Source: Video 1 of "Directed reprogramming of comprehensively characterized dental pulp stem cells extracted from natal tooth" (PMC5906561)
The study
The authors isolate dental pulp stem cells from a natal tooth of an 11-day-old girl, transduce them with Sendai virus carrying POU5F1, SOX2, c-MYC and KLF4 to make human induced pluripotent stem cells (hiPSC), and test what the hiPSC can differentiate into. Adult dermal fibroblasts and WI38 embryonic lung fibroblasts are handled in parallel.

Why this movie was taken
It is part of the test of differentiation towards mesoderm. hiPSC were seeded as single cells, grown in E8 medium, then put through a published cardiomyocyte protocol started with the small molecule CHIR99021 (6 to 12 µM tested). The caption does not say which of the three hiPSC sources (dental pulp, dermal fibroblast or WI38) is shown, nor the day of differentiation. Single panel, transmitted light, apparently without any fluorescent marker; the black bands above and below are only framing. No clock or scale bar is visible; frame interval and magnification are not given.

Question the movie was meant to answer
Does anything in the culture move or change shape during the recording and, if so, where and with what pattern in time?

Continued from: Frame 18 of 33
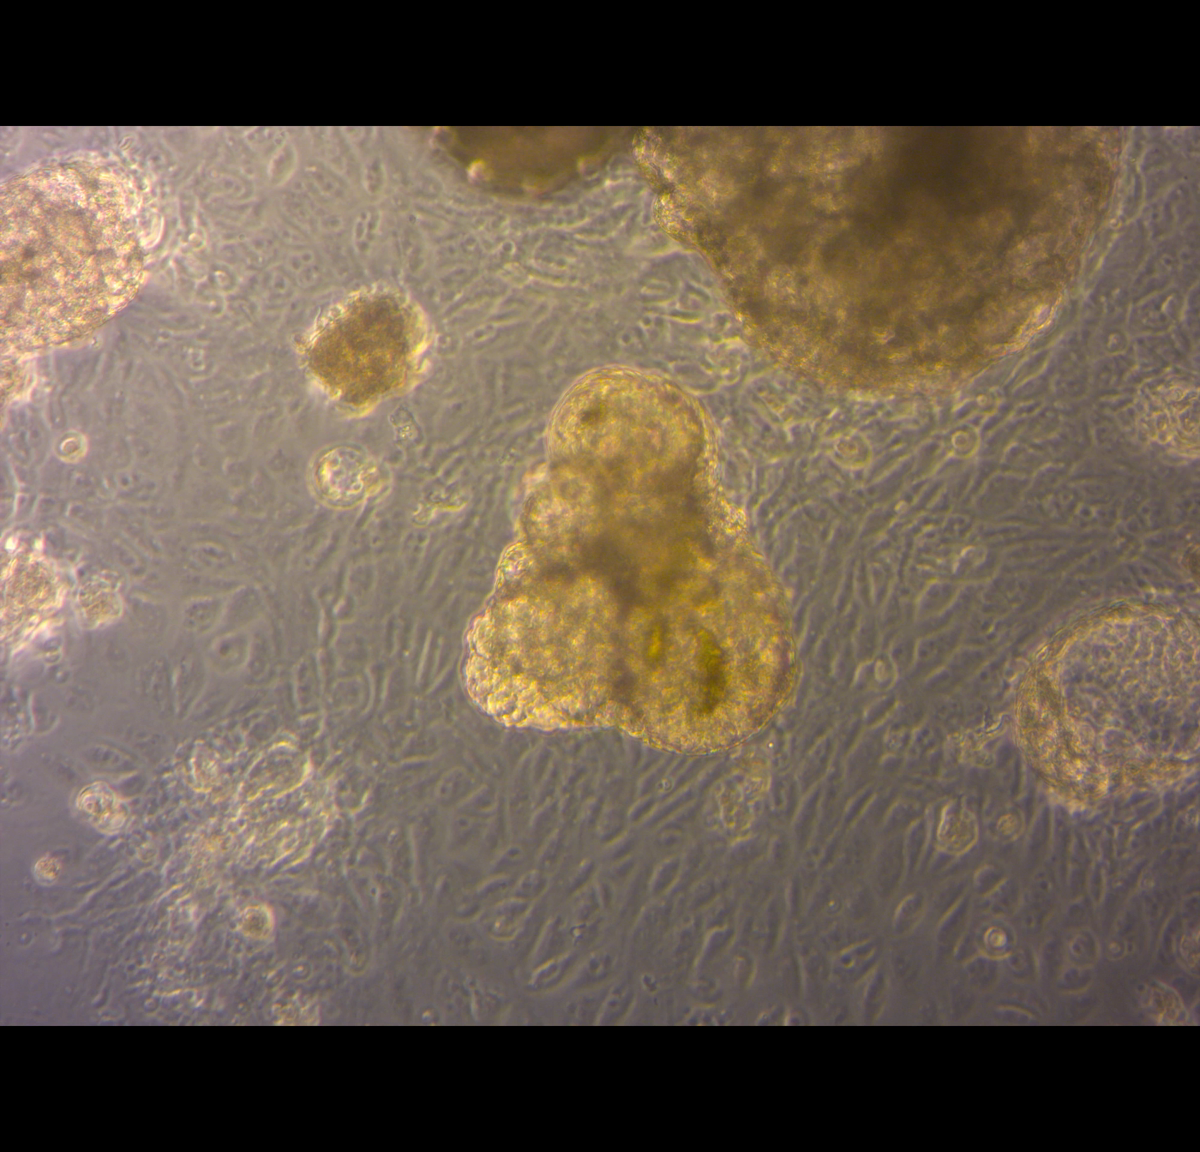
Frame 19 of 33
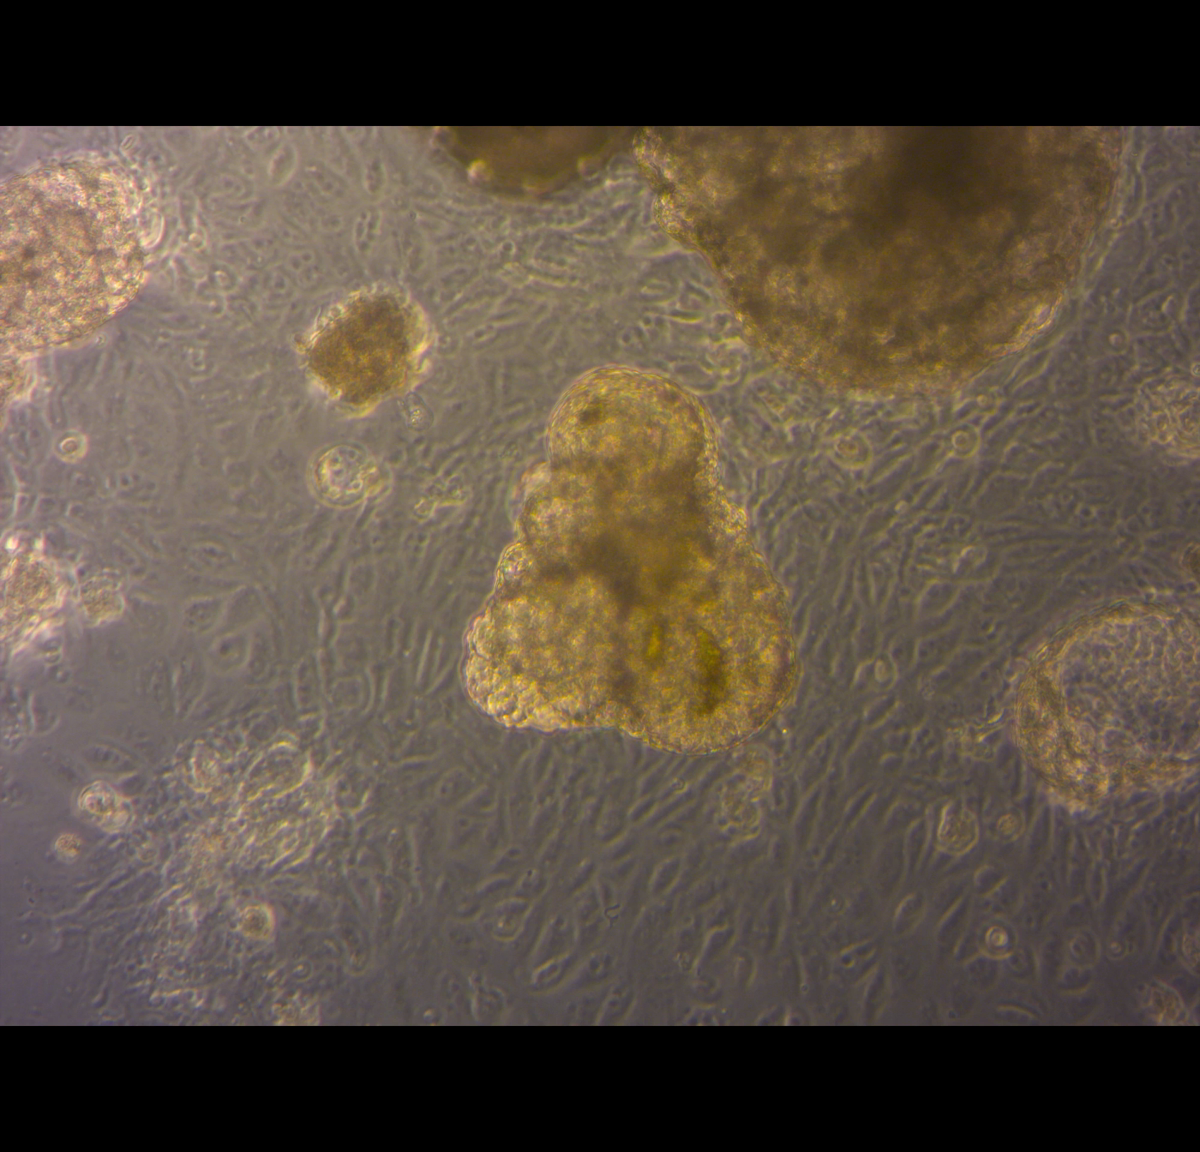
The three-lobed aggregate carries its third movement further. The lower-left lobe stays lifted and the waist stays drawn in, while the crown of the upper lobe rises, its base draws inward and the right flank flattens. This is the fuller shape the aggregate held for several frames earlier, and it was reached in the same order: the lower-left lobe first, the upper lobe afterwards. A contraction starting low in the mass and spreading upward would do this, although two frames per movement are too few to show real spread. There is no relaxation yet.

The medium continues to carry unattached cells. The farther flank clump turns and becomes more compact as it reaches the lower edge of the compact cluster, which does not yield. The nearer flank clump rises less. The rounded cell at lower left and the clump beneath the aggregate move in the same general direction, while a round cell beyond the ring-like neighbour barely moves. Shared flow explains this better than separate cells crawling.

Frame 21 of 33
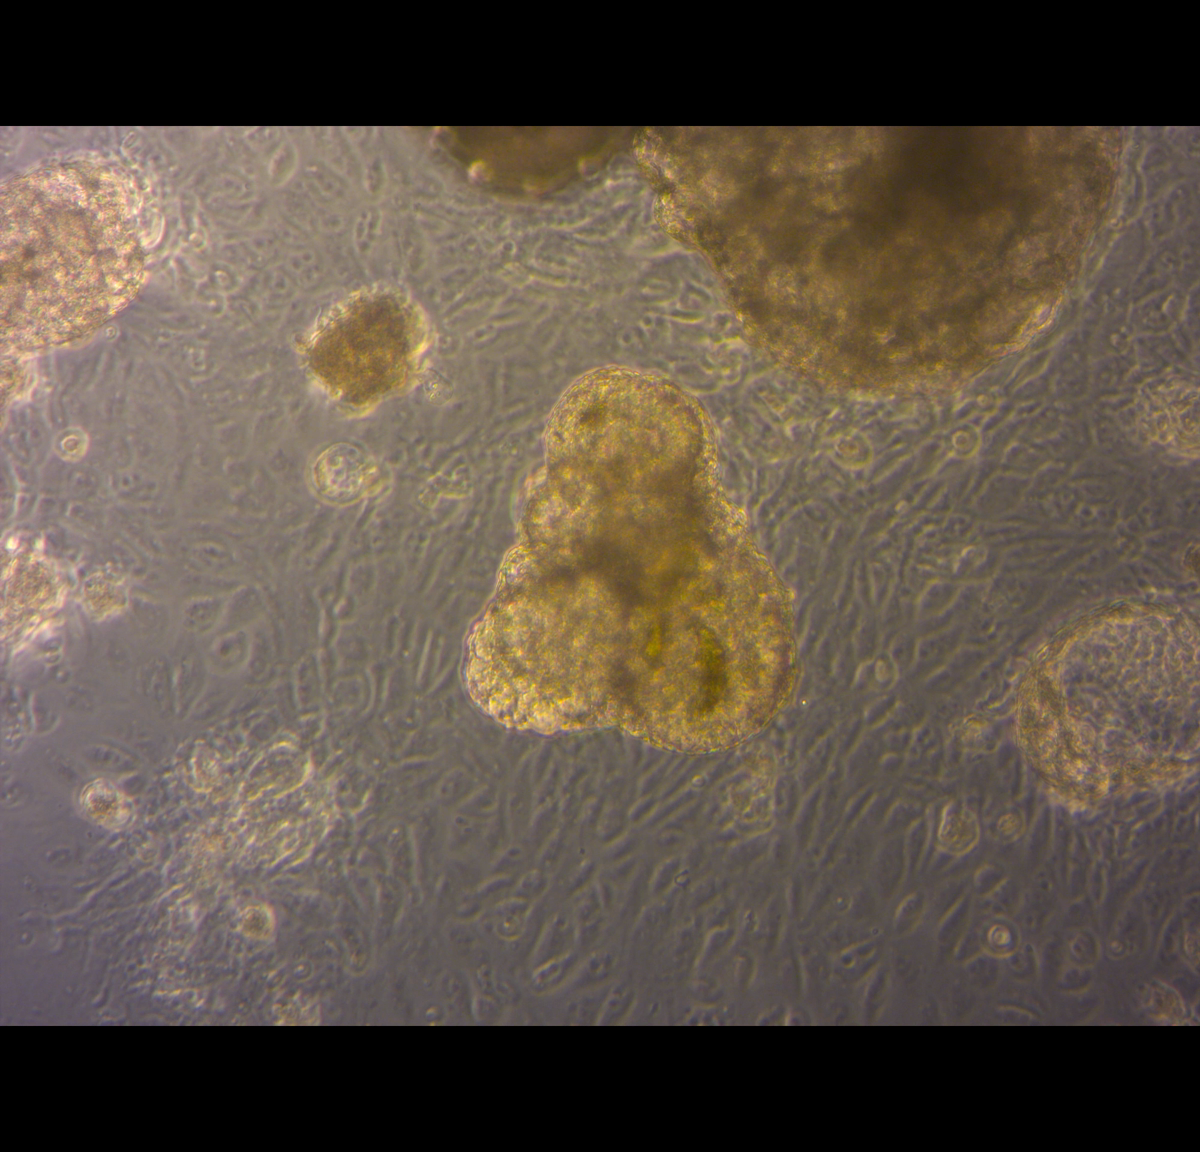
The three-lobed aggregate snaps back to its resting shape in the first step, completing a third deform-and-return movement. The lower-left lobe's underside settles down, the waist and right flank move out, the junction slides back and the upper lobe drops. One step later the upper lobe alone rises very slightly, as it did just before this movement, perhaps the tail or the beginning of another. Three returns through the same shapes, while the compact cluster, the thin-centred aggregate and the sheet keep still, favour shortening and elastic relaxation of coupled cells over settling or tilting. The intervals between movements are unequal at this sampling, so no rhythm can be read.

Unattached cells keep drifting. The farther flank clump slides past the compact cluster, and at lower left a small cell comes to overlap a larger, slower rounded one, probably at a different height.

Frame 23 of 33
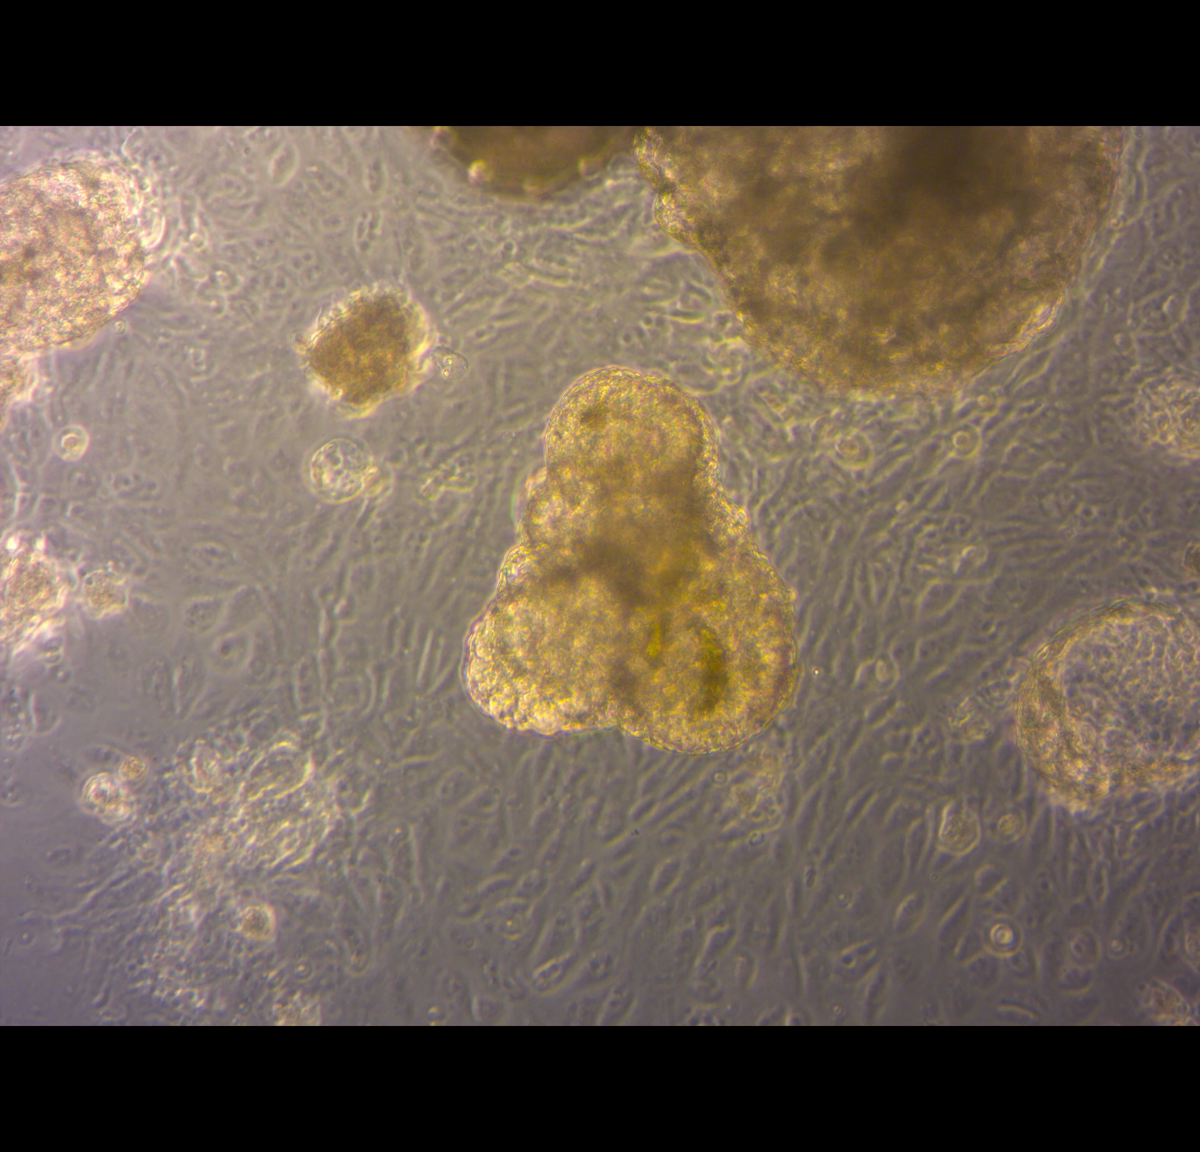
The three-lobed aggregate rests after its return: the slight rise of its upper lobe subsides, and its lobes, notches and underside then hold in the relaxed shape. I give its brighter cleft no weight because the whole field has brightened. Coupled cardiac cells resting between action potentials would look like this, but so would a passive mass that has stopped moving. The thin-centred aggregate stays quiet too.

Unattached cells keep drifting. At lower left, the small cell has come clear ahead of the larger rounded one, which hardly moves. They were therefore only passing, and the larger cell is probably held by the sheet or by slower fluid close to it. The farther flank clump rises beside the compact cluster and now shows a rounder, translucent outline around bright granules. It has probably turned to show another face, though swollen, dying cells could also look like this. The ring-like neighbour creeps slightly toward the compact cluster and its contents look clearer; a slow slide in one direction is not contraction.

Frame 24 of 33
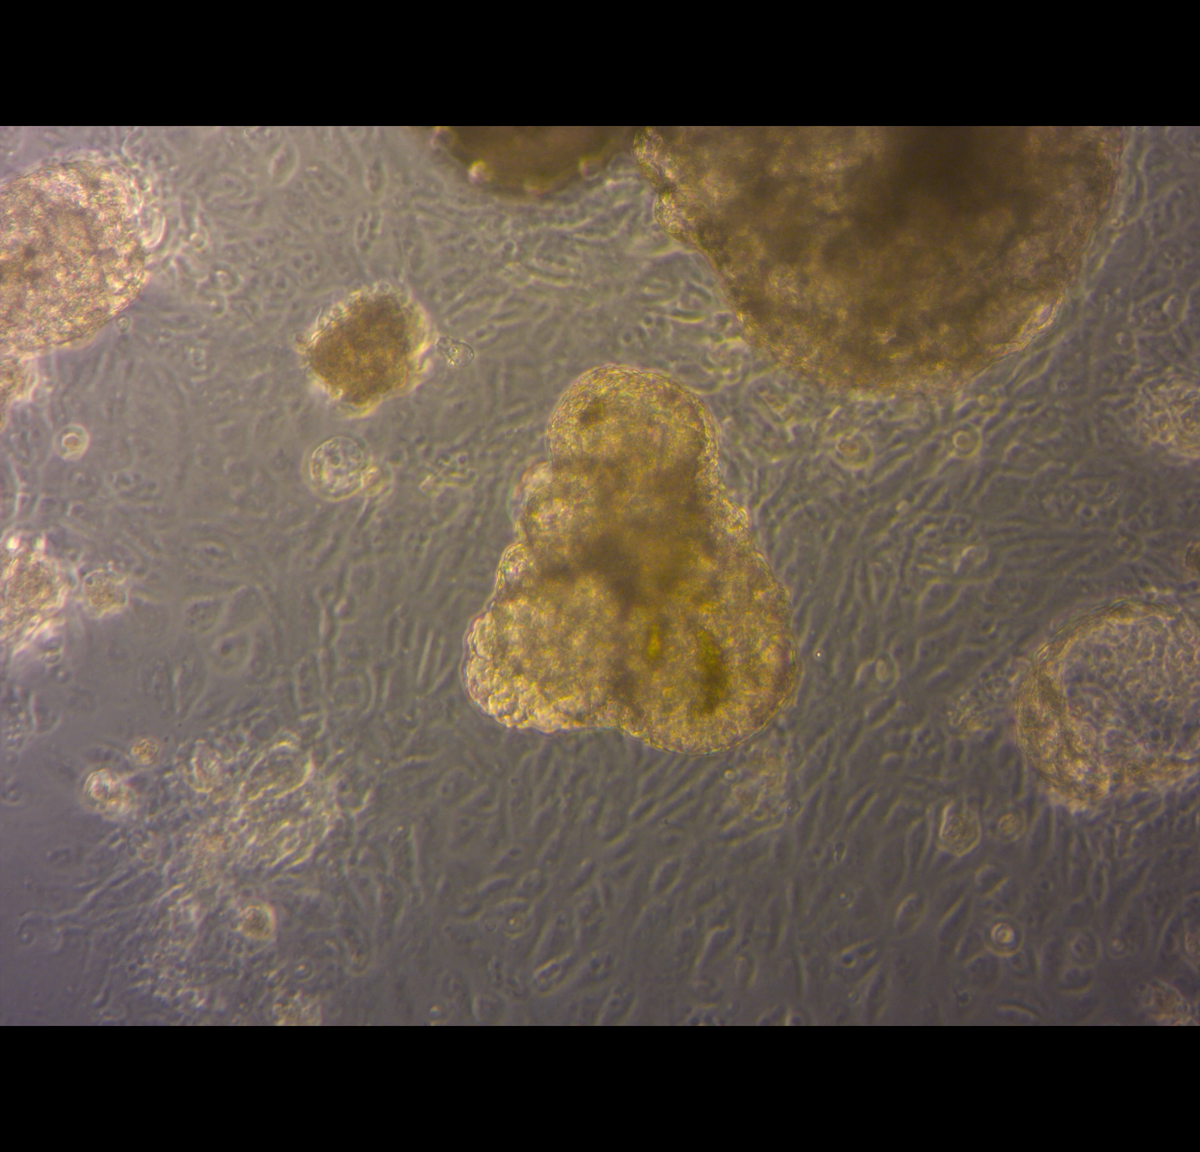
The three-lobed aggregate deforms for a fourth time, and in a single step it reaches the fuller shape. The crown of its upper lobe rises and the base draws in, sharpening the notch above the middle lobe, the underside of the lower-left lobe lifts slightly, the junction between the lobes shifts toward that lobe, and the right flank flattens. The compact cluster and surrounding spindle cells stay fixed, so the movement is local, and the slight dimming of the field cannot shift an outline. Repeated shortening of the same coupled cells against the same attachments would explain why this shape recurs. The earlier movements each showed an opening partial shape; here none was caught, which suggests the rise can be as fast as one frame interval. It has not yet been seen to return, and the gaps between movements look unequal.

Unattached cells drift on: the small cell at lower left pulls farther ahead of the slow rounded one, and the granular clump beside the compact cluster rises and becomes more pointed as it turns, which makes a round, swollen cell less likely.

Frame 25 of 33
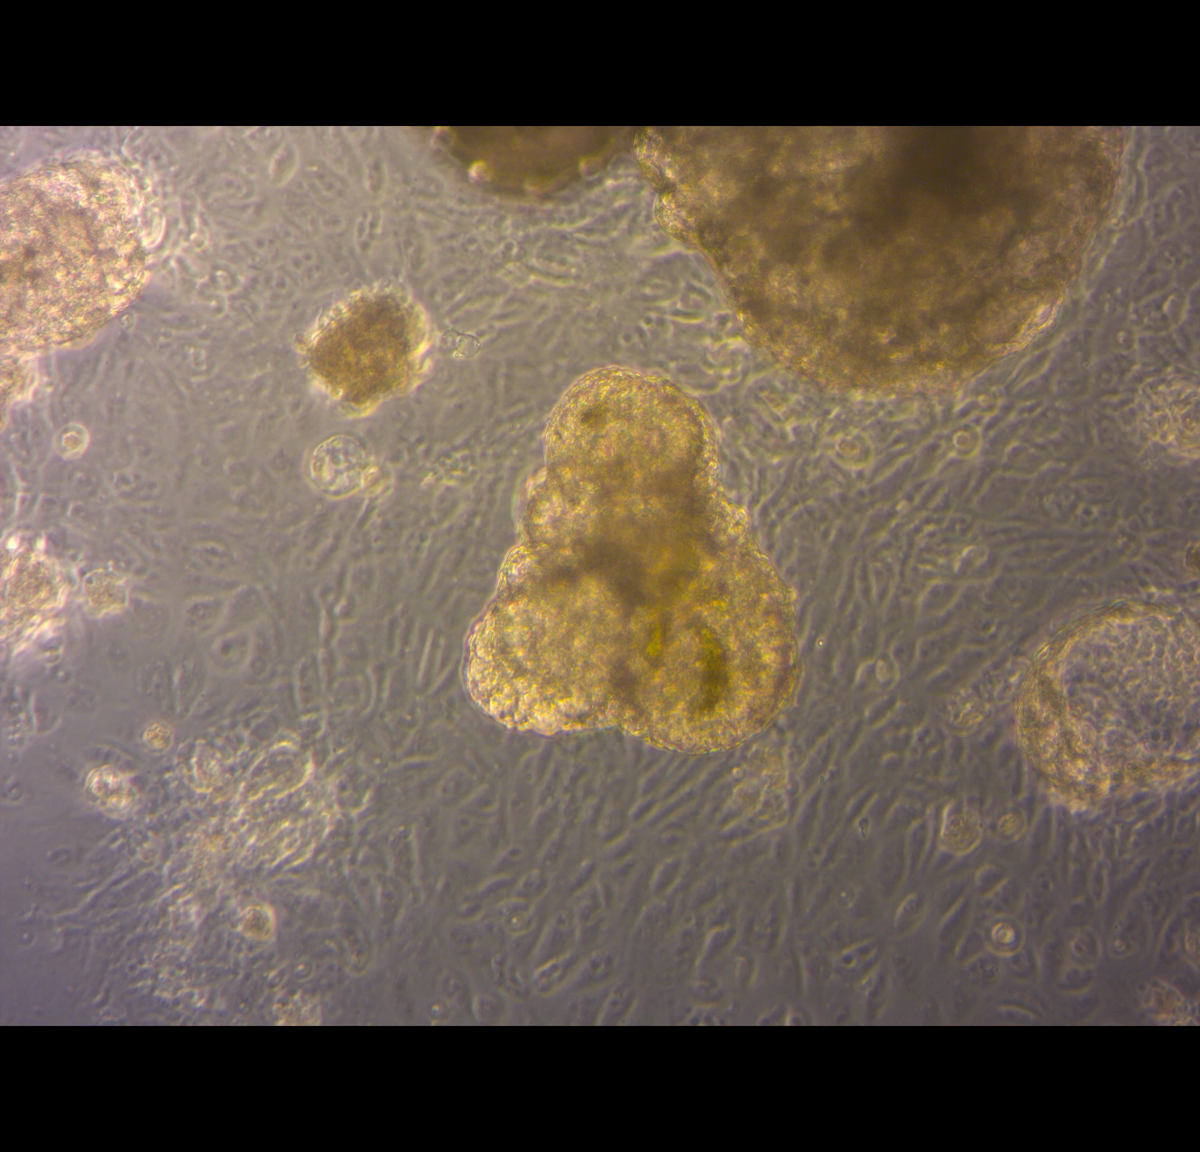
The three-lobed aggregate relaxes completely in one step, so its fourth movement rose and fell within two frame intervals. The upper lobe drops and its left side eases outward, the waist moves back out, the junction between the lobes returns, and the lower-left lobe's underside settles. So quick a reversal, with every lobe retracing its path to the shape seen before, is the best evidence so far for a twitch and argues against slow settling or tilting. The loose cells around it advance smoothly in both steps, so no pulse of fluid visibly pushed the aggregate out and back. The field has brightened, so I give the paler border between the lobes no weight. The spindle cells and compact cluster stay fixed.

The granular clump beside the compact cluster moves away from it and draws out into a thin tail, as loosely joined cells or matrix would in sheared medium. The small cell at lower left advances about three quarters of its own width while the larger rounded one barely moves, so the flow persists.

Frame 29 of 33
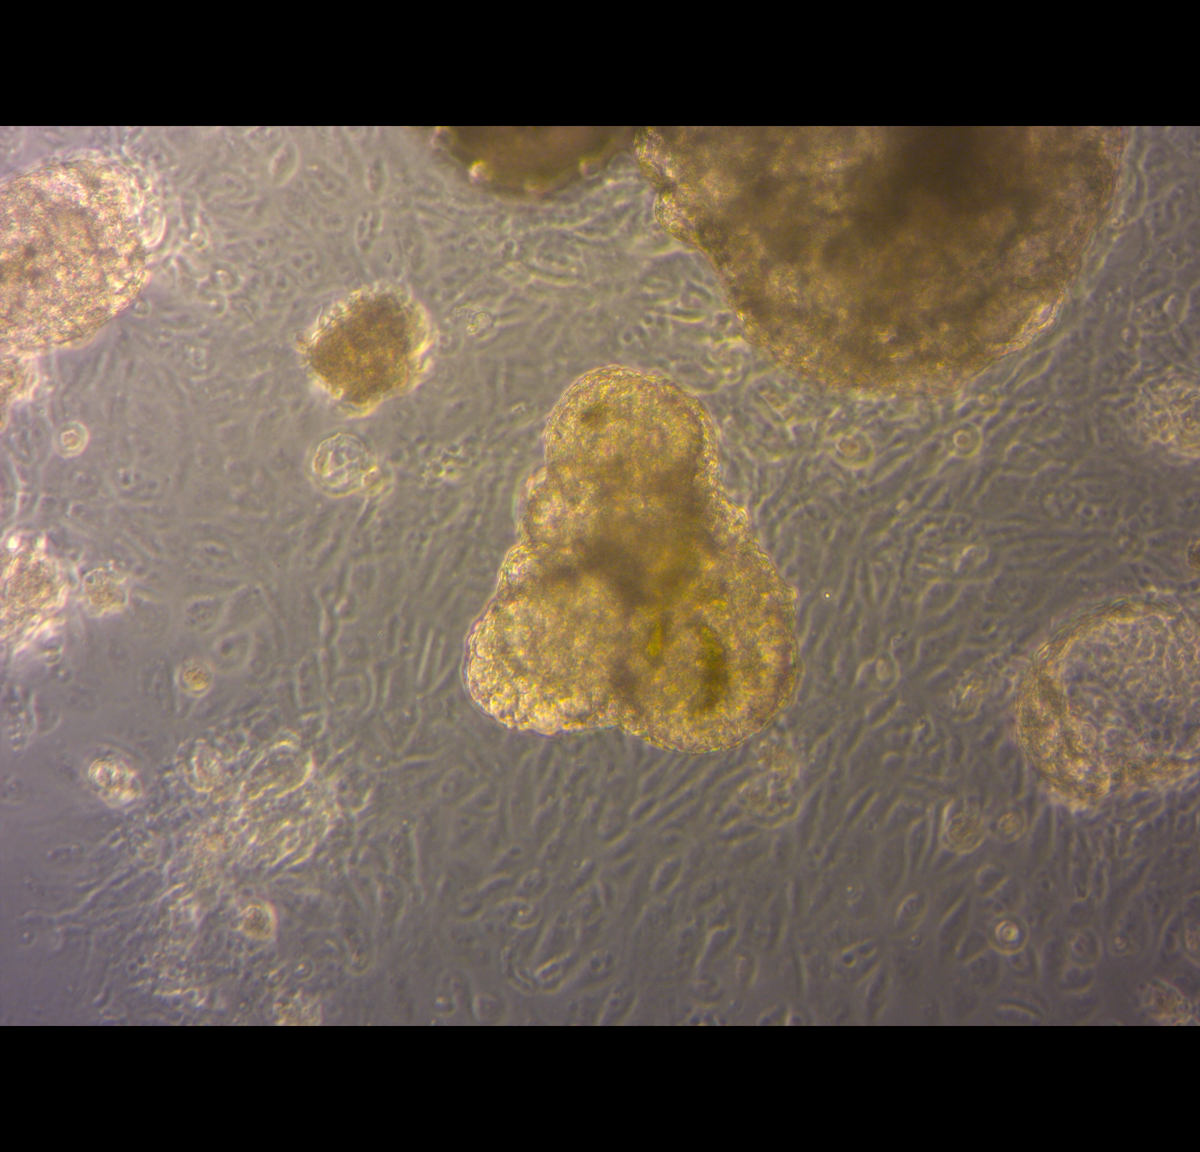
The three-lobed aggregate gives a fifth, smaller movement midway through this interval and is back at rest by its end. The upper lobe rises and the junction between the lobes shifts toward the lower-left lobe for one frame, while the lower-left lobe itself hardly lifts; one step later everything has returned, and the aggregate then holds still. Seeing the upper lobe displaced without the lower one would fit a frame caught late in a contraction, after the lower-left lobe had already relaxed, or a weaker beat confined to the upper part. Comparing only the ends of the interval would miss it, so shorter beats may fall between frames altogether.

The small cell at lower left gives a rough clock: it travels toward the ring-like neighbour in nearly equal steps. A steady current would carry it this way, and uneven frame spacing is then unlikely to explain the irregular aggregate movements. The larger rounded cell behind it barely advances, so it remains loosely held. Beyond the compact cluster, the granular clump loses its thin tail and becomes rounder as it drifts, as loosely joined material turning in the medium would.

